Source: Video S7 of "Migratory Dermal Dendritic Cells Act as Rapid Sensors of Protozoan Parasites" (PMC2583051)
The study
The authors use intravital two-photon microscopy in the ear skin of living, anaesthetised mice to film skin dendritic cells in normal skin, after a bacterial danger signal (LPS), and after injection of the parasite Leishmania major or inert beads into the dermis.

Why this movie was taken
It belongs to the LPS experiments. A CD11c-YFP mouse was given 50 µg LPS intravenously, and the dermis of the ear was filmed 6 h later; other recordings cover untreated skin and an earlier time after LPS. Yellow is YFP, marking dermal dendritic cells. Blue is second harmonic generation signal from extracellular matrix. No parasites or beads are present. Single panel; each frame is a maximum projection of a 21 µm stack. Stacks were taken every 30 s; 62 frames, with the printed clock running from 00:00:00 to 00:30:30. Scale bar 49 µm. The large dark rounded areas are not identified in the paper.

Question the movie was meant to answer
What do the shape and position of dermal dendritic cells do over half an hour, about 6 h after systemic LPS?

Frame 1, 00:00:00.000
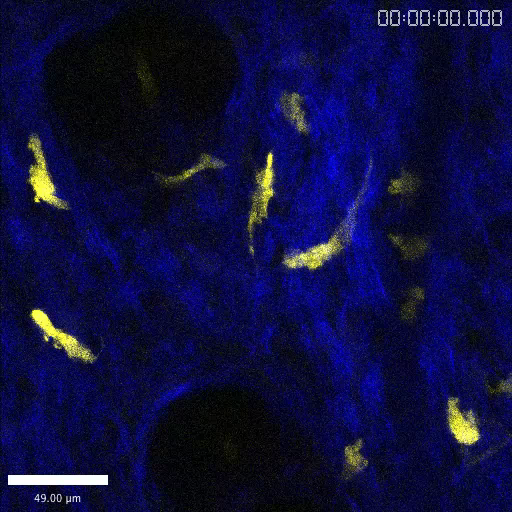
Dermal dendritic cells are the sentinels of this tissue: they sample antigen among collagen-rich fibres and, once matured, can carry it through lymphatics to the draining node. CD11c-driven YFP marks them here, and second harmonic signal outlines the collagen matrix they occupy. Other work shows that cells of this type can crawl by actin-driven amoeboid movement, reshaping as they squeeze between fibres. LPS signals through TLR4, so six hours after intravenous delivery the cells may have responded directly or to cytokines from endothelium and other neighbours. The test is whether they keep crawling, leave, or stay put while remodelling their processes.

At this moment roughly a dozen cells lie scattered and separate. Several are strongly elongated, about 35–50 µm long, and one curves for some 70 µm, tapering into a thin process alongside dense matrix, which suggests that fibres guide or constrain its shape. Others look compact, including three dim cells in a matrix-poor strip that could be a vessel or simply a gap; some may be only partly within the imaged stack. The rounded matrix-free areas, nearly 100 µm across, are possibly hair follicles or associated glands. Elongation fits either migration or anchored stretching, so one frame cannot establish motility.

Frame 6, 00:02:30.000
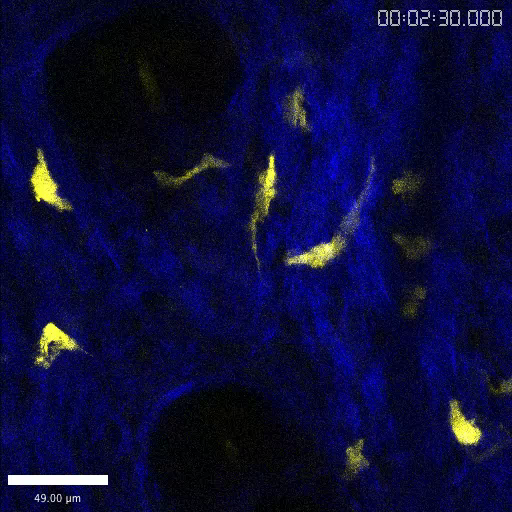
Over these two and a half minutes the dendritic cells mostly stay in place, but some actively rebuild their processes. The rod-shaped cell nearest the lower matrix-free area changes most: within the first minute a side protrusion pushes out from its mid-body, while its far end narrows and withdraws, leaving a thin thread, perhaps a lingering adhesion. Its opposite end later pulls in by several micrometres, so the rod becomes an inverted V with a lacy arm reaching about 12 µm past its old edge. Branched actin probably drives that arm and actomyosin contraction the retractions; the gaps could be spaces between folds or around fibres, or endocytic vacuoles.

The brightest cell, at the outer margin of the upper matrix-free area, shortens one process by about 7 µm, while the central cell pushes its thread-like process a few micrometres onward and the large curved cell narrows its blunt end without advancing. The three dim cells barely change. So elongation here does not yet mean crawling, though the remodelling cell could still be turning before it moves.

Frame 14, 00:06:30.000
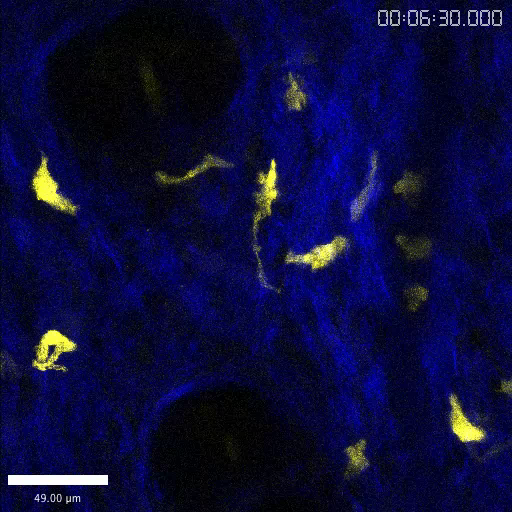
Most dendritic cells hold their bodies in place while their processes keep working, which makes probing the tissue more likely than travelling through it. The central cell sends its thread-like process about 10 µm further and hooks its tip sideways, in place by about 06:00, while its body shifts only a few micrometres; actin growth probably drives this. The remodelling cell loses its trailing thread by 04:30, and its arms meet in a loop with a splayed foot. It has not set off in a new direction; it may be wrapped around a fibre, though the projection could overlay separate arms.

The dim cell between the upper matrix-free area and the dense matrix does move: it backs away from the central cell, its leading edge advancing roughly 7 µm as its rear draws in by about 10 µm, so slow crawling is still possible.

The large curved "cell" is probably two: by about 03:30 a gap opens between the bright body and the dimmer strand along dense matrix, although a thin link could remain undetected.

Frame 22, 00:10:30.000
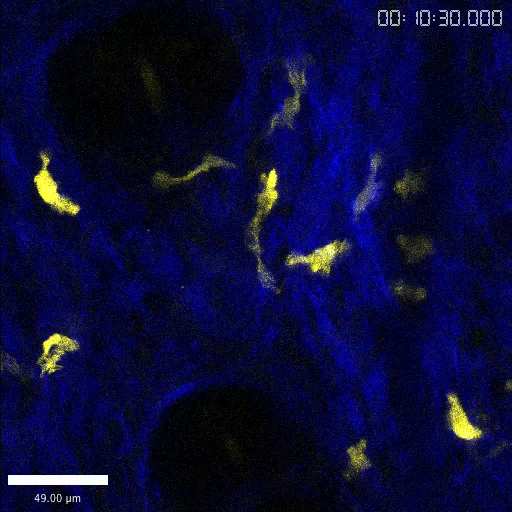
Two dendritic cells now redistribute along their length, while the population as a whole stays in place. The dim cell that had been backing away from the central cell changes course: it remains compact until about 08:00, then stretches to roughly 40 µm by 10:30, sending a new arm some 15 µm toward the central cell from what had been its rear. Dim material also spreads at the opposite end, so it has extended both ways rather than translocated, probably with two competing protrusions and no settled front; the material at the far end could instead belong to a second, deeper cell.

The central cell fills its existing thread from about 08:30. The process thickens while its tip hardly moves, and the opposite end draws in by about 5 µm. Cytoplasm has probably flowed into an anchored process, pushed by actomyosin contraction, which could precede body movement but does not yet show it.

The looped cell withdraws its splayed foot and narrows its central gap, making a stable wrap around a fibre less likely. The lowest cell in the matrix-poor strip flattens and extends sideways, so even that quiet group can remodel.

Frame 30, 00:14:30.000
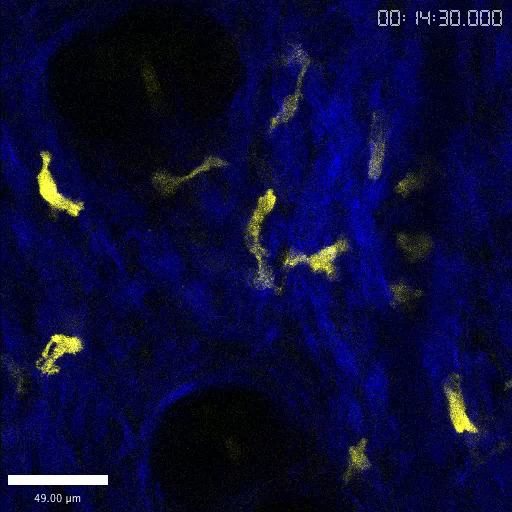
The dendritic-cell population is still mostly in place, but one member now clearly crawls. The dim cell along the dense matrix first extends its front; its rear then pulls free, mainly after 12:30. Both ends end up roughly 20 µm further along the fibre tract, averaging 4–5 µm/min, while the matrix around it stays put, so tissue drift is not the cause. Actin-driven protrusion and actomyosin contraction at the rear probably power this move, with the fibres perhaps acting as a track. It leaves the brighter body behind, strongly supporting the earlier split into two cells.

The central cell draws in its rear by about 10 µm while its far tip holds and the nearby foot broadens. Its bulk has thus advanced into the process, without new ground gained at the tip.

By contrast, the stretched cell beside the upper matrix-free area thins in the middle and swells at the end away from the central cell, as its newer arm slips back by a few micrometres. Its stretch has not become travel, and the continuous bridge makes a separate cell at the far end less likely.

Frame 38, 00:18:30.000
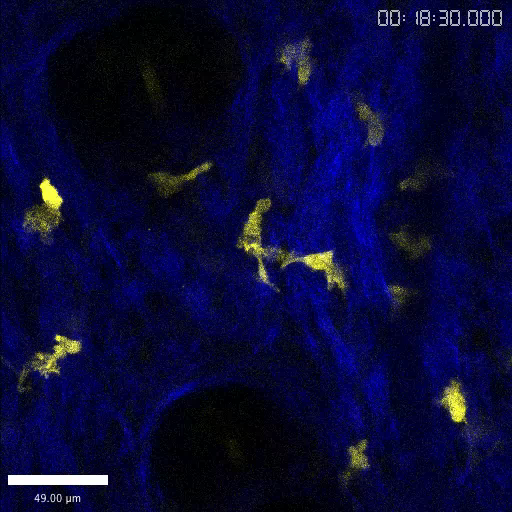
Dendritic cells are now retracting and redirecting processes, while crawling remains limited to a few. The dim crawler carries on along the fibre tract: its rear gains about 17 µm and its front about 10 µm, so contraction outpaces protrusion and it shortens. The stretched cell between it and the upper matrix-free area draws its lower arm up by some 25 µm, mostly by 17:00, gathering its body at the end that held. This fits actomyosin pulling toward an adhesion.

The central cell thins its foot and broadens near its middle, and by 18:00 a faint bridge joins it to the branched neighbour. They may be touching, though overlap in depth is possible; any signalling is unknown.

The brightest cell, left of the upper matrix-free area, withdraws both arms while a dim lobe about 20 µm wide grows beneath it, probably its own new sheet, less likely a second cell arriving from deeper. The loop opens into a ragged chain by 16:00, so it was a transient fold rather than a stable wrap.

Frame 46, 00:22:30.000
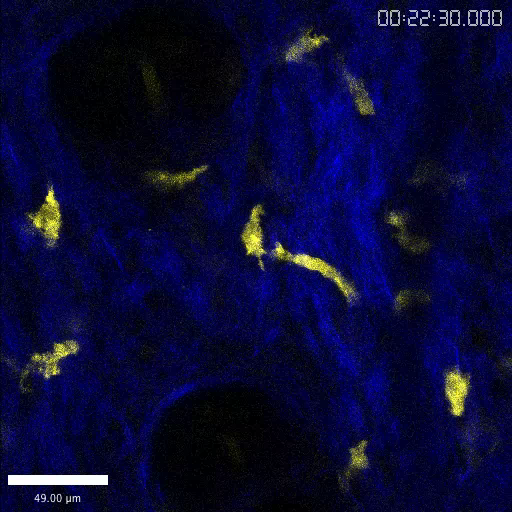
Dendritic cells are still rearranging cytoplasm more than relocating, but the dim crawler persists: its front and rear both advance by about 16 µm along the fibre tract, so it keeps nearly 4 µm/min with front and back now in step. Its neighbour finishes pulling in the arm that had reached toward the central cell and extends a new process the opposite way, the direction in which it was already backing off at 06:30; the arm now looks like a side venture that lost out.

The cells of the matrix-poor strip, quiet until now, also stir. The uppermost loses signal at its original edge while a faint band reaches across the strip, continuous with it, to the far side, so this cell may be starting to cross. The middle one pushes a knob-ended arm about 10 µm toward the edge of the dense matrix, mostly by 21:30.

The brightest cell empties its compact knob into the dim lobe, mostly by 21:00, becoming one tapered, more evenly filled body. That strongly favours its own sheet over a second cell; actomyosin contraction probably drove cytoplasm into it.

The central cell withdraws its thin foot by some 13 µm. Its branched neighbour smooths into a curved rod about 45 µm long, and the bridge between them thins until a gap appears by 22:00. Any contact was therefore brief, or merely overlap.

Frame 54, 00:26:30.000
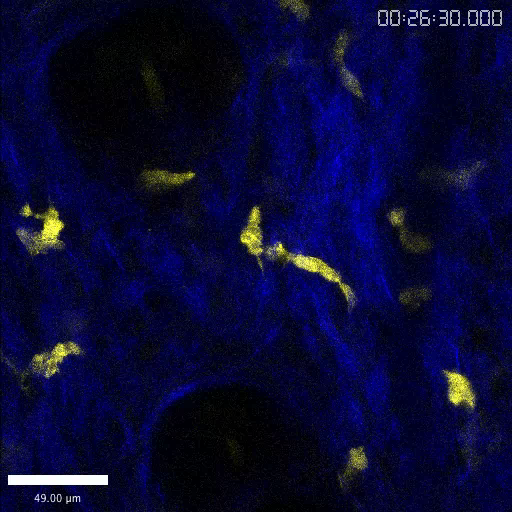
A second dendritic cell now crawls outright: the crawler's neighbour moves bodily in the direction of its new process. From about 24:00 its rear comes forward by roughly 20 µm, so that part of the cell has left the field by 26:30. Since it had edged this way early on, its arm toward the central cell was probably a detour between two runs rather than a first polarity that was later reversed.

The dim crawler keeps its pace: its front reaches about 17 µm further and its rear about 8 µm, so it stretches, bends and still carries its bulk some 16 µm, close to 4 µm/min.

The uppermost cell of the matrix-poor strip passes most of its bulk across the strip. Its near side fades almost completely as the far side brightens, with a continuous band between them, which favours one cell crossing over a second cell rising from depth.

Elsewhere, bodies stay put. The brightest cell pulls in its tapered tip by about 9 µm while extending a knobbed arm and a dim sheet sideways, so its tapered shape did not lead to travel. The curved rod narrows and extends its far end, while a faint patch again bridges it to the central cell. The earlier contact may thus recur rather than being simply brief, though depth overlap remains possible.

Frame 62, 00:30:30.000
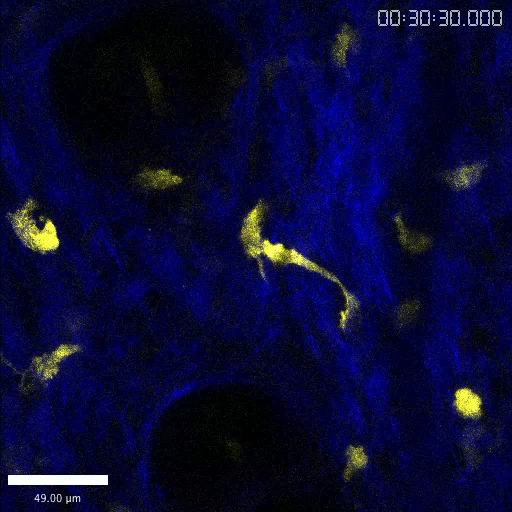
By the end of the half hour, most dendritic cells are still shifting cytoplasm and retracting processes in place, and only a few crawl. The curved rod shows both ends at work. Its thickest part shifts some 17 µm toward the central cell, filling the faint bridge, while the opposite process thins and its ragged tip hooks about 12 µm further out. That bridge was therefore probably the rod's own process. It stays against the central cell throughout, but contact in depth and any signalling remain unproven.

The neighbour of the dim crawler leaves the field by about 28:00. The crawler itself pulls its rear in by roughly 15 µm with little lasting gain at the front: from 27:30 it throws out a faint, broad side sheet, then withdraws it by 30:30, as if testing a turn. The uppermost strip cell ends as a compact, brighter body beyond the strip, about 29 µm from its start, so it has probably completed a crossing.

More slowly, the thin cell under the upper matrix-free area goes on drawing in its trailing end, now by about 6 µm, and shortens to roughly 24 µm. The brightest cell's arm and sheet close into a cup, while the bright cell in the lower matrix-poor strip withdraws its pointed end and rounds up by 29:00, probably through cortical actomyosin tension. Without an untreated comparison here, this pattern cannot be credited to LPS.

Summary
Dermal dendritic cells patrol collagen-rich tissue. In other work they advance by actin-rich protrusion and myosin II contraction at the rear, and immature cells move at fluctuating speeds (PMC7395046); forces are not reported here. Most cells remodelled more than they travelled. One rod folded into a loop by 06:30, which opened by about 16:00. The central cell extended a thread by 06:00, filled it from 08:30 and pulled its rear in; its bulk ended about 25 µm away. The brightest cell poured cytoplasm into a new lobe, mostly by 21:00, and was cup-shaped at 30:30, its bulk also shifted about 25 µm. A thin cell under the upper matrix-free area slid about 20 µm while shortening.

Two cells clearly crawled. The dim cell along dense matrix travelled nearly 80 µm net, mostly after 11:30 at about 4 µm/min. Its neighbour first edged away from the central cell, stretched an arm back toward it from 08:00, withdrew the arm mostly by 17:30, and left the field by about 28:00. A third, the uppermost cell of the matrix-poor strip, probably crossed that strip between about 18:00 and 29:00. Matrix drift of about 2 µm rules out tissue movement as the cause. Late on, a bright cell rounded up (29:00) and the curved rod gathered against the central cell.

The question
Largely answered for this field. At about 6 h after LPS, nearly every cell changes shape within minutes, but few travel far. Comparing 00:00 with 30:30, most traceable bodies lie within about 25 µm of their starting places, and the small cell beside the lower matrix-free area hardly moves. The population is mostly local and remodelling, but neither immobile nor uniformly elongated.

The paper's other recordings help. The share of labelled area still occupied after 5 min is about 40% in untreated skin, 79% at 2 h after LPS and 71% here; after 10 min it is about 23%, 70% and 54%. So cells in both LPS recordings change place and shape more slowly than untreated ones, and those at 6 h are somewhat more mobile than those at 2 h. This fits LPS slowing the cells, but it rests on one field each, the untreated film is only 15 min long, and site or depth could contribute. Projection also hides movement in depth.

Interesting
1. The uppermost strip cell fades at one edge as signal rises at the other, with a continuous band between, ending about 29 µm away. This could be perivascular or lymphatic-associated movement. That one cell crossed is fairly likely; that the strip is a vessel is a guess. Vessel labelling and three-dimensional tracking would test it.

2. The rod and central cell meet, separate and meet again, with the rod's bulk gathered there by 30:30. This could be exchange of signals or antigen, or shared guidance by fibres. Close apposition is likely, but true contact is uncertain. Two-colour mosaic labelling with high-resolution depth stacks, plus calcium or antigen-transfer reporters, would help.

3. The persistent crawler follows the dense fibre tract while most nearby cells stay local. Matrix may guide a particular motile state or subset. The alignment is clear for this cell, but one cell makes guidance only a moderate guess. Comparing many tracks with fibre orientation, labelling subsets, and perturbing collagen or myosin II would test it.

